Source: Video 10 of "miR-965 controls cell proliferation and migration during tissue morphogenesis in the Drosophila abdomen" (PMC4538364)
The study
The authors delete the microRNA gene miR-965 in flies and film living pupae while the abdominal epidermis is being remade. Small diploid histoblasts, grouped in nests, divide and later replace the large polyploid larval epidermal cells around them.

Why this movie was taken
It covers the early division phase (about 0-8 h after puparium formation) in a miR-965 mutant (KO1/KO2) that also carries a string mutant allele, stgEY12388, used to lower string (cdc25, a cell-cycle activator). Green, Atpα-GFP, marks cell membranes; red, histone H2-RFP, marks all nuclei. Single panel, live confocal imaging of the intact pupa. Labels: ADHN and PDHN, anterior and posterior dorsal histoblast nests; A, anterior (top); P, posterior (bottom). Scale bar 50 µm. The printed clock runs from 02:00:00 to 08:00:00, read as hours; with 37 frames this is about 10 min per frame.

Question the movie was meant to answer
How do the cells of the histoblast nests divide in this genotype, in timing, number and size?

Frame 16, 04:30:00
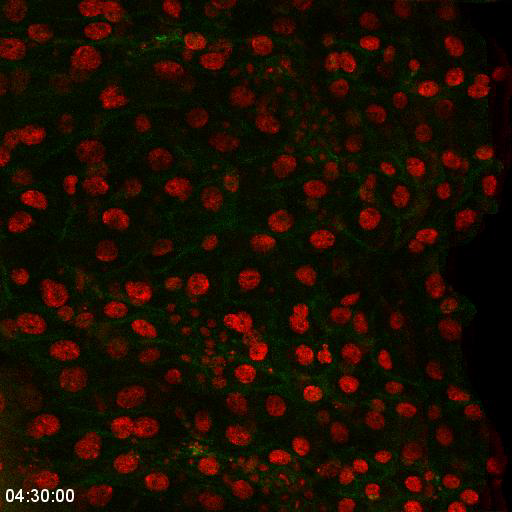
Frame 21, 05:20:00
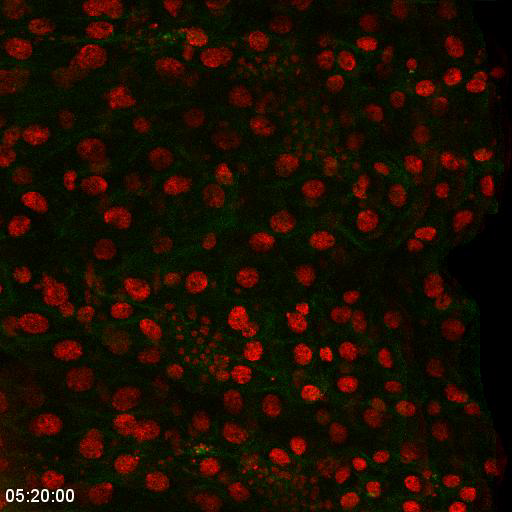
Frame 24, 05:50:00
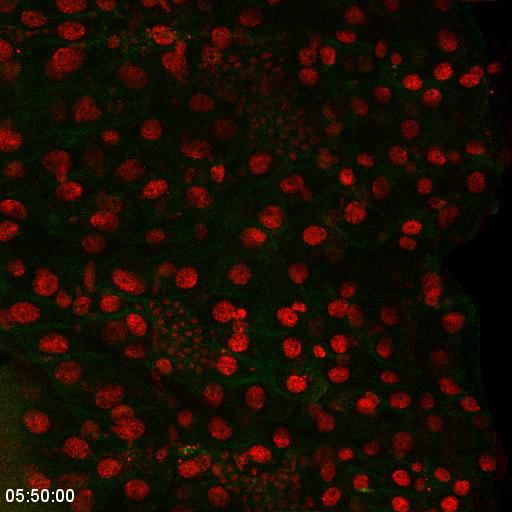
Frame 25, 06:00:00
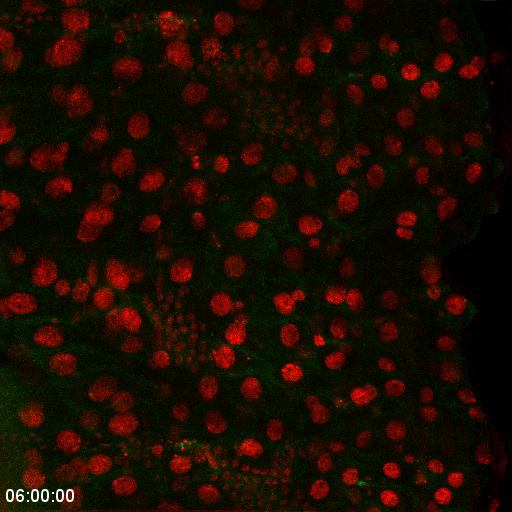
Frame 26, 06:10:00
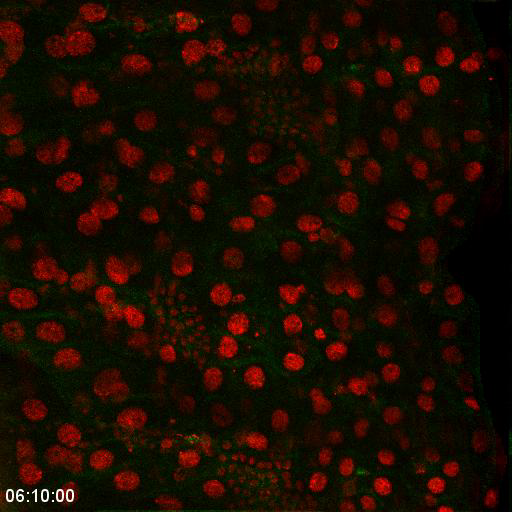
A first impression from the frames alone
A nucleus in a larval pair seems to shrink and condense over about 2.5 h, then leaves fragments and vanishes. Seen: from 02:00 two nuclei touch here. From about 04:00 to 04:40 the outer one looks mottled and lobed. By 05:40-05:50 it is smaller and brighter, at 06:00-06:30 it is a compact bright body in the same position relative to its partner, at 06:40 it is a small fleck with fragments nearby, and at 06:50 it is absent while neighbouring nuclei stay sharp. Its width falls roughly by half by eye. The notes call the late bright body a likely hemocyte, but its steady position beside one nucleus lets it be traced back, with gaps, to the mottled nucleus. Established knowledge: larval epidermal cells are mainly eliminated much later, as histoblasts spread, so pyknosis of a larval nucleus at 4-7 h would be early. Inference: early isolated death of a larval or underlying cell. A hemocyte replacing that nucleus in the same spot, or a focus change, could give the same sequence.

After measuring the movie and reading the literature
Small nuclei beside larval nuclei condense early
In one young fly pupa, a small nucleus next to a larger larval skin nucleus shrank and brightened over about two hours and then dropped out of view, and two nearby small nuclei shrank too, which looks like early cell death, although the kind of cell and the cause are not known.

Cell identity, cause and dependence on genotype cannot be tested here: there is no z-stack, death sensor, cell marker or control at this age. What follows concerns three nuclei in one hemisegment of one animal.

The event is in the pixels. Lateral to the posterior nest, a 12 um nucleus touches a 16 um nucleus at 02:00 and can be followed to 06:40. It keeps its size to about 04:40, apart from frames where the pair cannot be split, then its area falls from 196 to 84-90 px. Mean red rises from 131 to 164 by 05:40, while the partner and lower neighbour neither shrink nor brighten. A detector given no positions finds no compact bright body in frames 1-19, then finds this nucleus in every frame from 22 to 29. The fall starts before the sample moves, and loss of focus should dim a nucleus. Chromatin condensation is the best reading.

The first description needs correction. The nucleus shifts from about 10 to 23 um from its partner. Its diameter falls by a third, not half. Its final loss coincides with movement, and a second condensed body vanishes at 06:50 and returns at 07:00, so time of loss and fragmentation are uncertain. It is not isolated: two more small nuclei within about 75 um shrink at similar times. One becomes a bright ring; the other brightens only briefly and then dims, so its case is weaker. Three of 39 automatically listed small bright objects is the count; small nuclei in general do not do this. Some stable nuclei also lose measured area after movement begins, so late sizes are approximate.

Which cells? In early frames each of the three seems to sit within the outline of a cell with a large nucleus, and they later slide relative to it. That suggests, but does not show, cells beneath the epidermis. Doomed dorsal muscles condense their nuclei before head eversion, but lateral ones die later. Some dorsal sensory neurons never reach the adult, hour not found. Larval epidermal death is described from about 20 h, so epidermal identity would make this early.

The source paper reports pyknosis at this stage only for histoblasts. It uses this movie for the string rescue; Figure 5 shows adult penetrance and the matching stills leave these nuclei unmarked.

Verdict: shrinkage and condensation confirmed; death likely; 'larval epidermal' unproven and 'isolated' wrong. Probably ordinary loss of larval cells, a new case of a known kind.

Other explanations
(1) Early death of a larval epidermal cell, or loss of one nucleus of a binucleate one, about 25%. For: shared outline in frame 1, brightness like neighbours. Against: smaller from the start (183-192 against 284-341 px), moves independently. Would need z and a membrane marker; cannot be run. (2) Dorsal external oblique muscle nuclei (within the sub-epidermal reading, about 20%). For: they condense before head eversion without fragmenting. Against: DEOM1, nearest the midline, starts by 8 h, and lateral DEOM2 dies later, while these are lateral to the nest at 5-7 h. (3) Sensory neurons (within sub-epidermal, about 15-20%). For: clones of ddaA, ddaB and ddaF never seen in adults (0 of 9, 8, 21). Against: hour of death not found; nuclei spread over about 75 um; no neurites marked. (4) Hemocyte in the same place or carrying a corpse, about 10%: hemocytes migrate at about 5-6 h, but T1 is continuous from a 12 um nucleus. (5) Focus, motion or compression, about 10-15%: it does change areas after f23 (Nb, N, P2, P3) and could explain T2's late dimming, but T1's decline starts in still frames f17-f22 with brightening.

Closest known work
Nearest: PMC4855724 (opened): live pupal abdomen; doomed DEOM nuclei condense before head eversion without fragmenting, mononucleate cells condense then fragment in about 45 min after +6 h from head eversion. Same: nuclear condensation in live abdomen. Left as new: three unmarked small nuclei lateral to the posterior nest at about 5-7 h. PMC6030163 (opened): DEOM1 histolysis by 8 h, DEOM2 gone by 24 h. PMC2762467 (opened): some larval dorsal sensory neurons do not reach the adult; hemocytes migrate at 5-6 h; no hour of those deaths found. PMC11472926 (opened): LEC apoptosis from 20 h, nest-bordering LECs preferentially around nest expansion; over 12 h later. PMC4538364 (source, opened): histoblast death at this stage. PMC13615693 (abstract only): Hippo up-regulation gives premature LEC removal; hour not checked.

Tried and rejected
Rejected: 'isolated' (T2, T3 also shrink); 'steady position' (10 to 23 um); 'width halves' (diameter falls by about a third); histoblast death as in Video 3 (T1 is 12 um and outside the nest). Also rejected: a general loss of small nuclei (3 of 39 automated small bright objects followed; the other 36 were not tracked one by one, but compact bright bodies stay at 0-3 per frame up to f36). Display scaling: p99 flat at 163-168 over f9-f23. Repeated frames: none (smallest difference 8.0). Controls at the right age: none exist among the paper's movies with labelled larval nuclei that I opened. Searches cover titles and abstracts only.

